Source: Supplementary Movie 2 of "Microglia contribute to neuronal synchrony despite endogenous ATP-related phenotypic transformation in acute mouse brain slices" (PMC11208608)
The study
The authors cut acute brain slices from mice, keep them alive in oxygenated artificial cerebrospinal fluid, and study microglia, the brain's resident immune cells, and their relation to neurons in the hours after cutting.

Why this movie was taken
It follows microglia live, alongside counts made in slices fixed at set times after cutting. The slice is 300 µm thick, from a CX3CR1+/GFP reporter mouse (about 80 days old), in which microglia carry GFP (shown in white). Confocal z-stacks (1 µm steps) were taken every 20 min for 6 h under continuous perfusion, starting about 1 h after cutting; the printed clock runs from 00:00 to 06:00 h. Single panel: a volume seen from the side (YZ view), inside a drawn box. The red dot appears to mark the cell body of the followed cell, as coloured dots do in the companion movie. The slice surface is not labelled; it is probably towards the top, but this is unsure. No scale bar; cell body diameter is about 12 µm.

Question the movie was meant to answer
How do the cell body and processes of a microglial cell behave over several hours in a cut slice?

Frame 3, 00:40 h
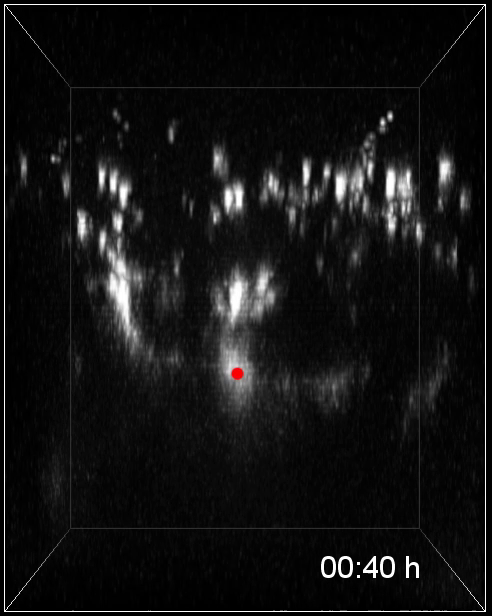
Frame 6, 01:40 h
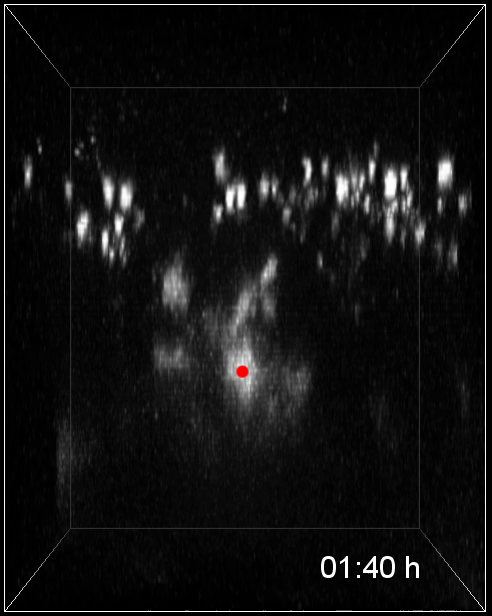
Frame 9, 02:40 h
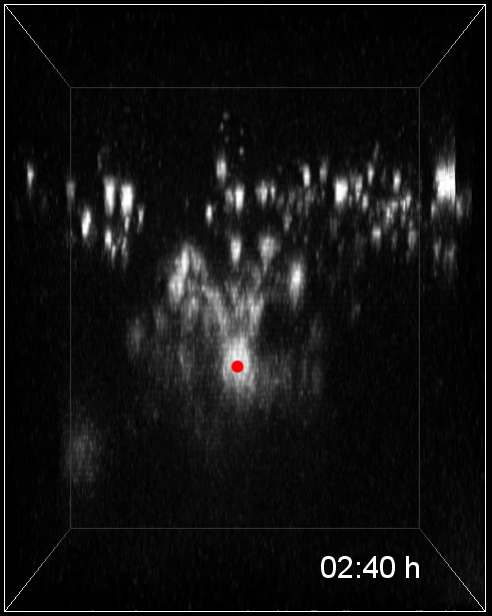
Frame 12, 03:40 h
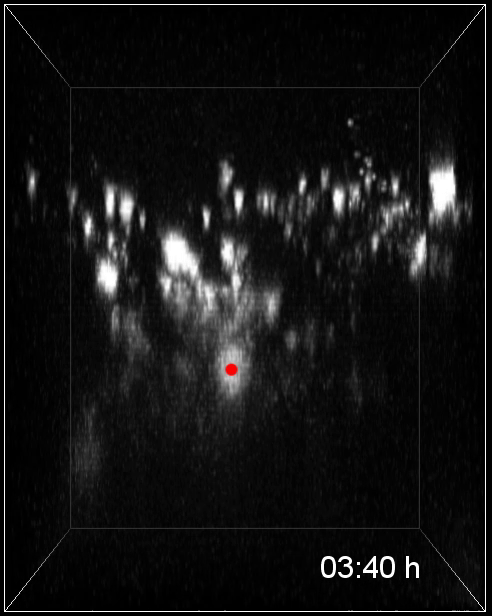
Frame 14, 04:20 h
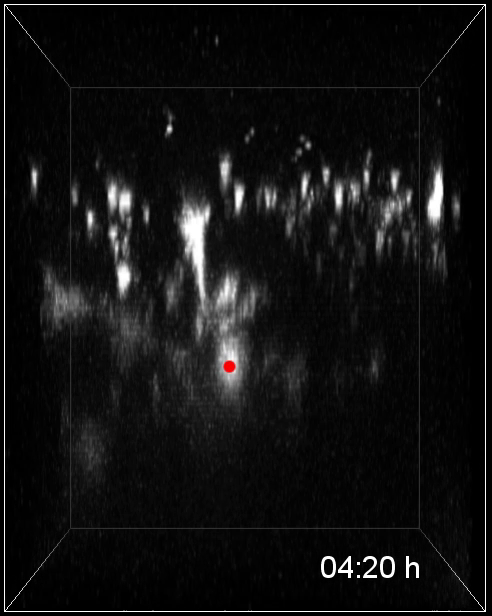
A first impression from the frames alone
The winning arm emerges from a compact mass that had stayed in one place for over two hours. Seen: a dim compact mass appears here by 00:40-01:00 and keeps almost the same lateral position and depth through 03:20, while the other arms are remade every 20 min. At 02:20 an arch from the followed soma reaches it. At 03:40 the very bright oval that becomes the dominant end appears at this same lateral position, slightly shallower. By 04:20-04:40 the original spot is nearly empty and the bright end lies in the shallow layer with a tail pointing to the soma. The notes treat the mass as a probable branch and the arm as the product of competition between arms, but they do not make the link that the stable node is the source of the winner. Inference: either a stabilised branch node (an adhesion or organelle hub) seeds the winner, or the node is a second microglial body that moved to the surface between 03:20 and 04:40. The second reading would reverse the 'body stays, arm grows' account.

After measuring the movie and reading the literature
A lingering process clump beside the winning arm
In one filmed microglial cell in a cut mouse brain slice, a small clump stayed in place for about two and a half to three hours; the bright arm that finally took over appeared just above it, but its stalk lay on a neighbouring branch, and lasting clumps like this are common in the paper's other movies.

What could not be tested comes first. The movie is a side view of one cell, without a nuclear label or XY view, so it cannot show whether the mass and the followed body lie at the same X position, nor what causes either to persist or grow.

A microglial body stays almost still while its processes are rebuilt, ending with one arm and a bright bouquet near the presumed surface. The first reader proposed that this arm grew from a compact mass in place for over two hours, or that the mass was a climbing second body.

The mass is real and lasting in this one cell. Its lateral peak stays within 168-179 px in 7 of 7 frames from 01:20 to 03:20, and its site stays bright for 9-10 consecutive frames. Drift does not explain this. It is not cell-body-sized: it is narrower than the soma in 10 of 10 paired frames.

Lasting sites are not special. A compact process hub holds its place in Movie 1 in 14 of 15 frames, and off-soma sites last at least 9 frames in 3 of 6 Movie 3 cells, though each at only one of two thresholds.

The claimed origin is weak. The bright oval appears above the mass in a single 20-min step, without gradual growth and without loss of signal from the mass. The final shaft lies at x 200-202 in 6 of 6 frames, where another branch was already present in 7 of 7 earlier frames; a dim remnant of the mass stays at x about 170 in frames 14-15. That remnant meets, dimly, one of the reader's own refuting conditions.

Several measurements go against my reading. Oval and mass share lateral position, the mass fades as the arm grows, no link to the soma is visible before 02:20, and in frame 10 a mirrored control path (67) is nearly as strong as the mass's path (71). The mass is as bright as or brighter than the soma edge in 9 of 10 frames, so a second body is unlikely but not excluded.

The paper reports a nearly still body with strong process redistribution and shows no figure of this cell in Figs. 1-2 or Supplementary Fig. 1. The nearest paper I opened describes one-branch selection in zebrafish microglia, tied to the centrosome. What is left as new is one unlabelled example; seeding of the arm by the mass is unsupported.

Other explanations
(1) Mass seeds the winner (stable adhesion, organelle or centrosome hub), about 15%. For: same lateral position as the oval, arch at 02:20, mass fades 04:00-04:20. Against: not depleted at 03:40, no gradual upward growth, shaft off to one side. Organelle and adhesion: untested.
(2) Second microglial body that climbs, about 8%. For: compact, unlinked in frames 3-7, as bright as or brighter than the soma edge. Against: narrower in 10 of 10 frames, shape changes, remnant left behind, final end multi-lobed and tied to the followed soma in 5 of 5 frames. Not excluded without XY stacks.
(3) Projection coincidence: mass lies at another X position, for example part of the retracting left arm or another cell, about 11%. For: maximum-type side view; left arm passes close by in frames 2-5. Against: apparent join from 02:20.
(4) Drift, debris or display artefact, about 1%. Debris is stable over frames 3-10; the mass appears, changes and fades. Saturation limits intensity budgets after frame 11.

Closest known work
Nearest opened: PMC9674339 (passages). Zebrafish microglia with many branches engulf through one branch at a time, and the centrosome moves into it. Same: one branch is selected. Differs: engulfment, labelled centrosome, no lasting clump beside a later winner. Left as new: one unlabelled example of a lasting clump next to a later dominant arm in a mouse slice.
PMC11208608 (source, passages and figures): same movie, reports process redistribution with a still body.
PMC11604457 (passages): acute-slice microglial processes slower after 4 h; 20-min recordings.
PMC4916329 (passages): processes move to swollen axons, no soma migration.
PMC13365027 (passages): aged microglia in slices, soma mobility.
PMC10929239, PMC13476746: search results only, not opened. Stence et al. 2001 (Glia): seen only in a reference list, probably relevant, not read.

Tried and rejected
Drift: rejected for frames 3-10. Matching the Movie 2 cell to a Movie 3 panel by drift-correction margins: no secure match, so X position stays unknown. Whole-cell transfer by signal budget: no loss at 03:40, but saturation prevents an exact budget. Brightness as proof against a soma: dropped, since the mass is at least as bright as the soma edge in 9 of 10 frames. My earlier width comparison at different frames overlapped (mass up to 30 px in frame 9; soma down to 23); replaced by the paired measure. Movie 3 persistence is threshold-dependent, and small static dots in panel 0,1 were set aside as debris by eye. The first submission misdescribed the path controls; corrected here.

